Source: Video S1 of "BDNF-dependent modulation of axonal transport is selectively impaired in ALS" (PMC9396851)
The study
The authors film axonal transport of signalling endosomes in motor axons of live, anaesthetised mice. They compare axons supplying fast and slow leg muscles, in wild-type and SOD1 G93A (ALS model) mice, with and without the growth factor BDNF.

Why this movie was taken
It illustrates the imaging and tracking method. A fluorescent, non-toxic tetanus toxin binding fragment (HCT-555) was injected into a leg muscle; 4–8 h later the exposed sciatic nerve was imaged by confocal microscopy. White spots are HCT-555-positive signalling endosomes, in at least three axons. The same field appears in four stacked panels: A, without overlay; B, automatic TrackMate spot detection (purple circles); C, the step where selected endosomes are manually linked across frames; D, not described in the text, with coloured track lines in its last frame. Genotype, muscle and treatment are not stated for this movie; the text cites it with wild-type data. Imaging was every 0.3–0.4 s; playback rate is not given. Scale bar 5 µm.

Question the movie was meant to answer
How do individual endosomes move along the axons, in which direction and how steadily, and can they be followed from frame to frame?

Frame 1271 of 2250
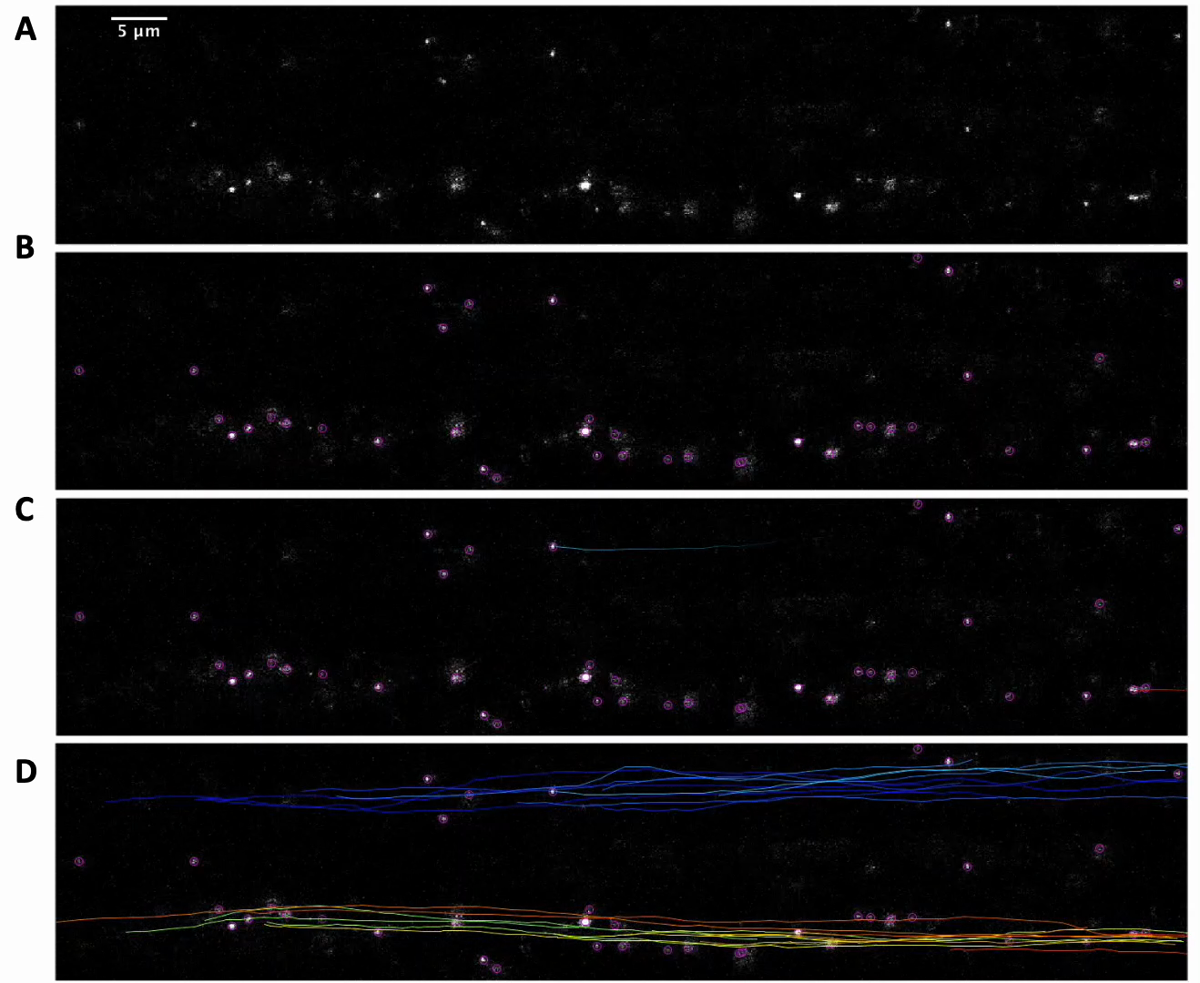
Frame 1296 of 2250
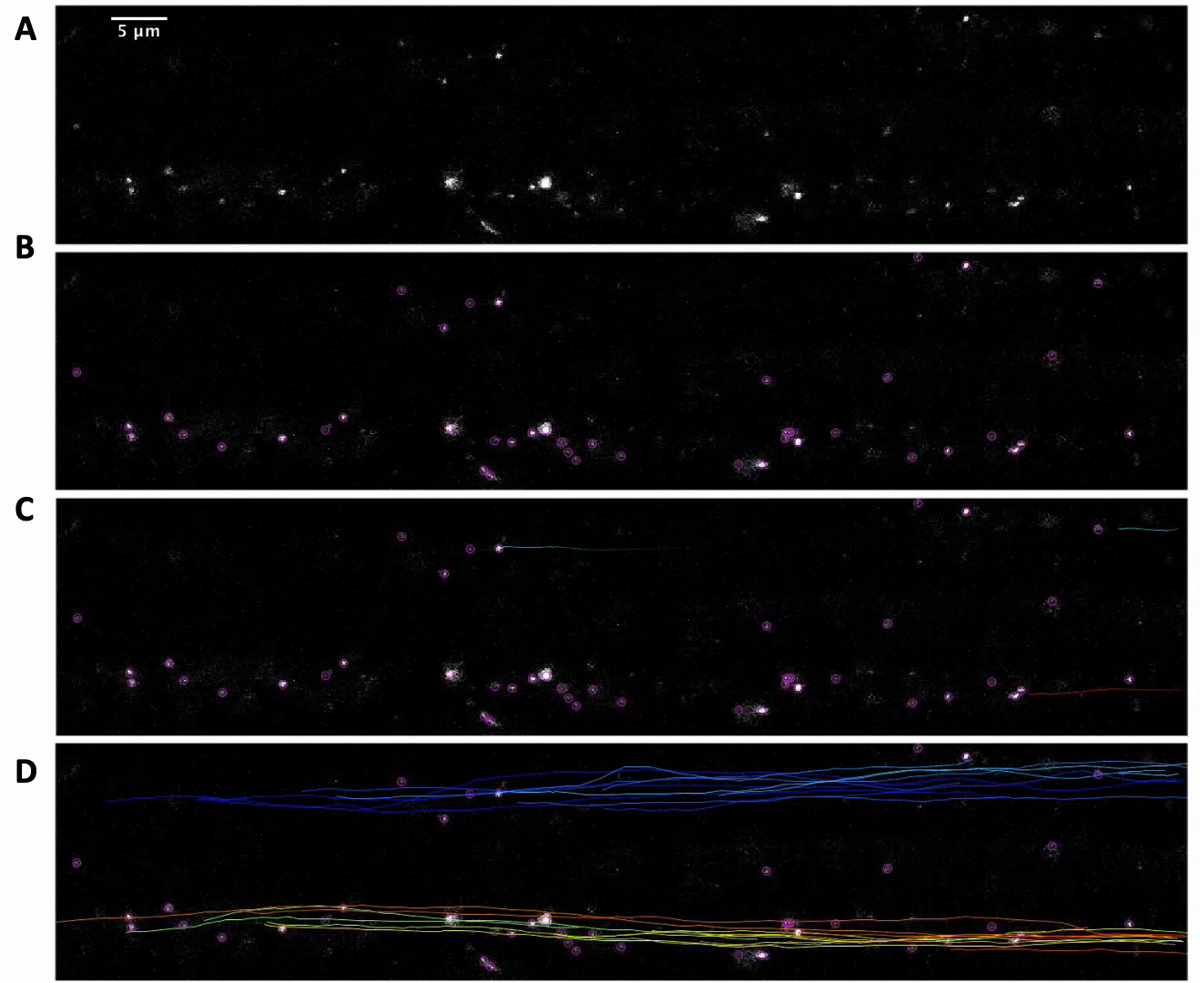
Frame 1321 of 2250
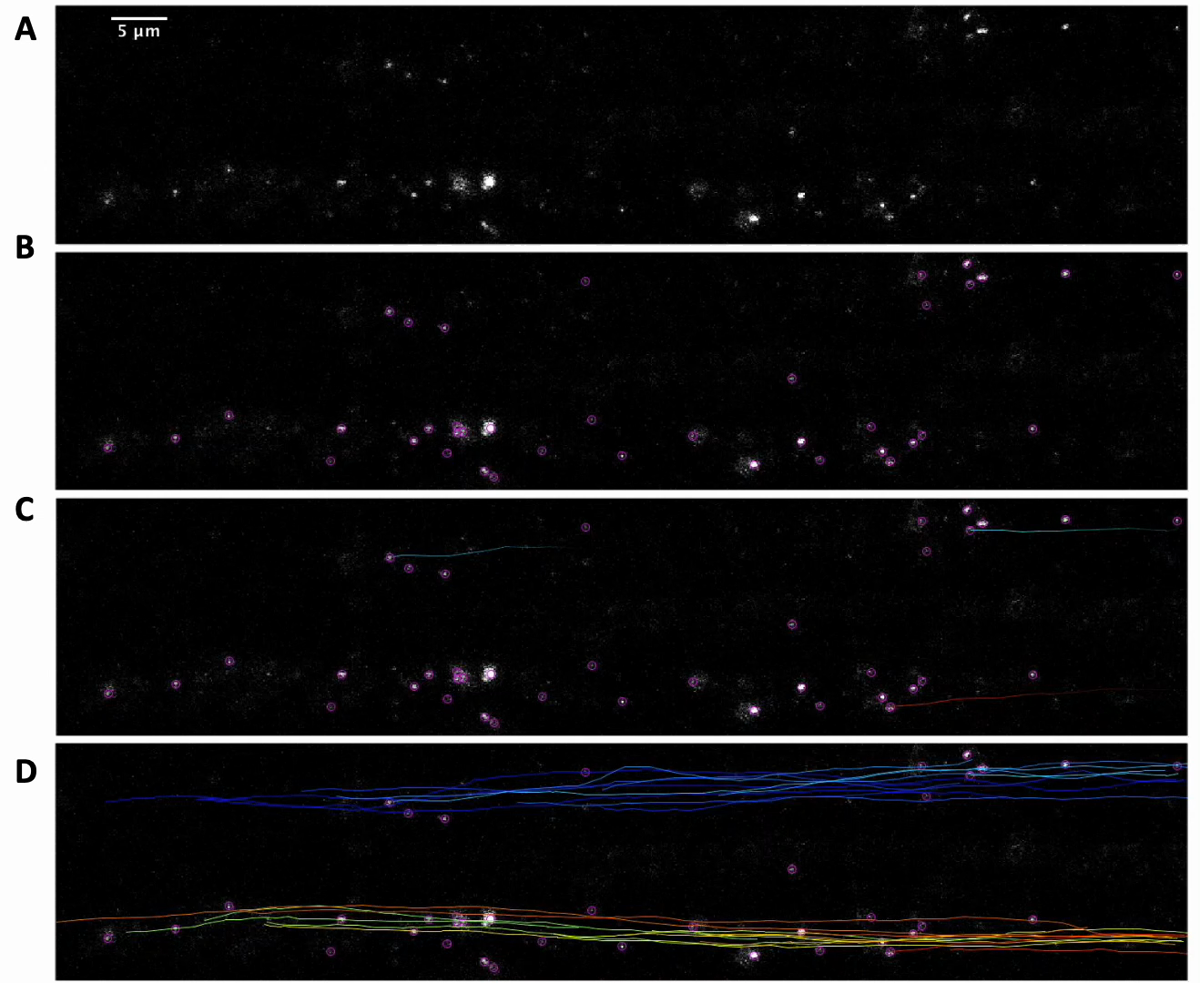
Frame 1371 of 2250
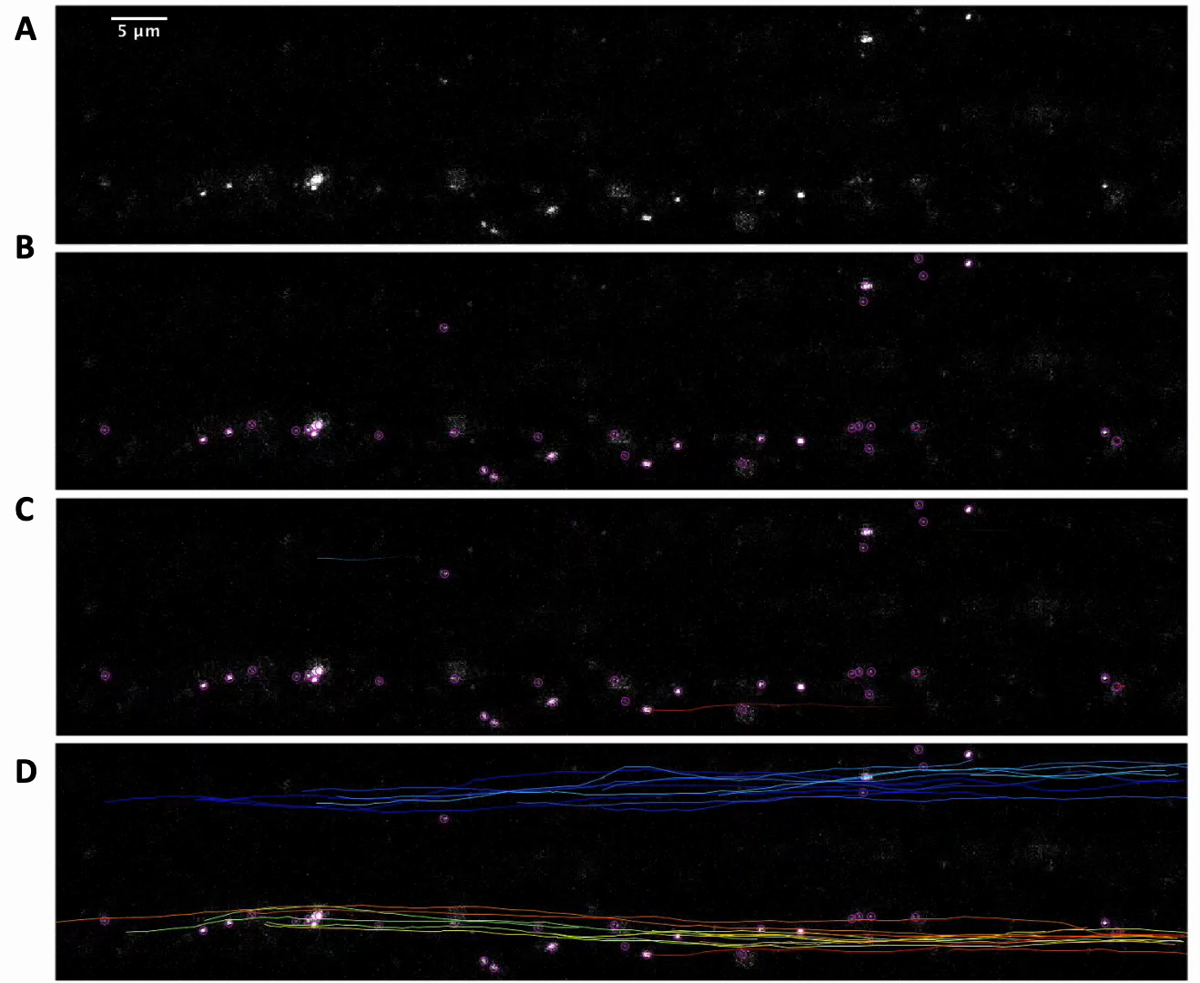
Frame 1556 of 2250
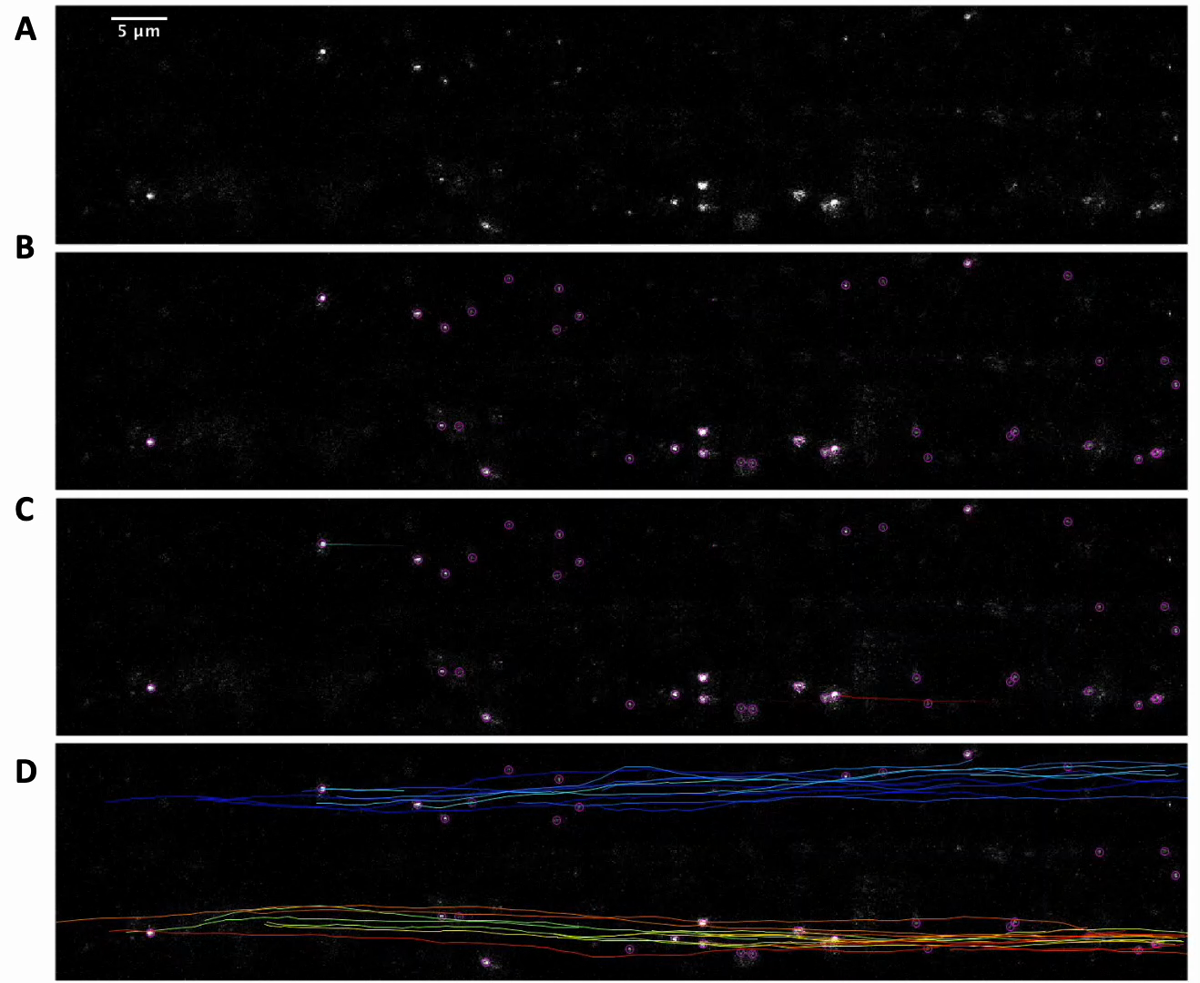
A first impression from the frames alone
An endosome slips backward once and then stays parked for the rest of the movie. Seen: a bright upper-band endosome slips about 1.5 µm toward the presumed muscle end between about 1271 and 1296. A bright spot then stays at that place, within sub-micrometre error, in every later sheet to 2246 while many endosomes run past. The notes follow the hold only to about 1371. At three movie frames per image it lasts roughly 95-125 s. Known: most in vivo HCT endosomes move fast with short pauses. Inference: the reversal may mark a switch from a motile to an anchored state (dynein release then tethering, or capture by a static organelle) rather than an ordinary tug-of-war pause.

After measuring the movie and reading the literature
A stalled nerve parcel jiggled, then stayed put
In a live mouse nerve, one cargo parcel travelling towards the cell body stopped, jiggled about a micrometre back and forth for a few seconds, and then stayed parked for the remaining two minutes of the film; with one such event, the film cannot say whether the backward step had anything to do with the parking.

The key test could not decide the matter. It asks whether endosomes that step backward are likelier to stop for good. Six bright stops in the upper axon could be followed from arrival: a lasting hold followed 1 of 2 reversals and 1 of 4 stops without reversal. The difference leans toward the first reader but rests on one endosome per cell of the table. No second movie or anchor label exists.

What is seen is one real, long arrest. Signalling endosomes carry growth-factor messages from muscle to cell body. This one enters from the muscle side, stops near the top edge, and remains as a continuous bright spot until the film ends. At 0.388 s per image the final hold lasts about 123 s. Signal never drops to its pre-arrival level, so no exchange of endosomes is seen, though only every fourth movie frame was available.

The '1.5 µm slip' needs correcting. The endosome had paused from frame 1237, about 3.6 s before it moved again. It then jumped 0.9 µm back, returned, ran 1.3 µm forward and came back to the pause site, ending with a 0.3-0.4 µm creep. Three compact reference spots stayed still at the jumps; one elongated spot at the bottom did shift with the same signs, by less than half as much. Later creep and dimming look like drift and focus.

The evidence pulls both ways. One other endosome parked for about 45 s straight from forward motion, and one apparently stepped back 0.8 µm and then left, with a blurred frame in between. Yet the target's final reversal does lead straight into its hold, and its first pause was short enough to be a separate, ordinary one. A faint static punctum lay about 1 µm away beforehand; a neighbour that close would occur by chance about 6% of the time, but the spacing later changed. Capture is thus possible and unproven.

The source paper knows the class: 'terminal pausing carriers' are defined and excluded, and its wild-type soleus kymograph, Fig. S3C, shows a paused endosome moving toward the muscle and parking again. Figs 1, 2, 4, S1 and S4 give only speeds and percentage of time paused. In fish axons, mitochondria often pause longer around direction changes.

Verdict: a new example of a known behaviour. An ordinary terminal pause with a wobble is most likely (0.6); reversal as a switch is untested rather than refuted, and no claim extends beyond this one endosome.

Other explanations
1. Reversal marks a switch from motile to anchored (first reader). For: the last reversal leads straight into a 123 s hold; hold after 1 of 2 reversals versus 1 of 4 other stops. Against: paused before; 1 of 2 long holds had no reversal; probably 1 of 2 reversals had no hold. No anchor is visible. About 0.15.

2. Capture beside a static structure. For: a faint punctum at (918,12) was there before arrival and, weakly, back to the first frames; it persists beside the parked endosome. The jump at 1265 (918,15.5) lands within 3-4 px of it. Only 11 puncta at least half as bright lie in about 577 µm² of upper band, so one within 1 µm by chance is about 6% (calculated after the fact, uniform placing). The x=901 stop was within a few micrometres. Against: separation changes from 11-12 px (1.0-1.1 µm) at 1310-1500 to 7-8 px (0.6-0.7 µm) after 1910; the back-track fades to background at frames 849-889. About 0.18, overlapping with 1.

3. A different endosome takes the place. Against: one bright spot per decoded frame from 1237 to 1297, signal never lost. About 0.04; undecoded frames remain.

4. Tissue movement or scan distortion makes the jumps. For: bottom reference shifts with the same signs. Against: three compact references, including the nearest, do not. About 0.03.

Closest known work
Nearest: PMC9396851 (source; opened): terminal pauses defined and excluded, and Fig. S3C shows a paused endosome moving backward and parking again. What is left as new: only a frame-by-frame description of one such event, including its earlier pause and jiggle.

PMC11544082 (opened, passages): HcT endosomes in mouse sciatic nerve; more immobile endosomes distal to nodes of Ranvier, S-shaped and circular paths, terminal pauses excluded. Same cargo and arrests; no node is marked here, and no reversal-then-arrest statement was seen in those passages.

PMC6579510 (opened, passages): mitochondria in zebrafish axons; transient direction changes often had longer pauses and pausing was likelier near a stationary mitochondrion. Closest to the first reader's idea and to rival 2, tested on many; different organelle and species.

PMC9008462 (opened, passages): BDNF quantum dots in cultured sensory axons; 77/400 stationary, some resuming; only two temporary reversals in the microchannels. Differs: in vitro.

PMC4666412 (opened, passages): imaging method; no reversal-arrest link in those passages.

PMC10662051 (abstract only): purified opposing motors give runs, pauses and reversals. PMC7873188 (abstract only): vesicles pause at microtubule ends.

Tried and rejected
- My earlier statement that faint puncta are common was checked and dropped: 11 in about 577 µm².
- Using 'arrest came first' as decisive: dropped, because the first pause was short and followed by a forward run.
- Automatic census: first version swamped by the panel border and noise (1588 segments); after filtering, 58 segments still mixed axons and broken tracks. Used only to pick the stops then tracked by hand.
- Excluded from the six: x=961 (slow forward creep, not a stop); x=867 and x=917 (too dim for a clear arrival); x=596 (already there at start). The lower axon's x=742 hold (1185 on) seems to begin with a forward step from 762 but is too crowded to count.
- The punctum tracker jumped onto the target by about 1609; later positions come from mean images.
- The nearest reference is lost at the top edge for about 1569-1930, so drift there is poorly known.
- Brightness gain by fusion: no lasting rise.

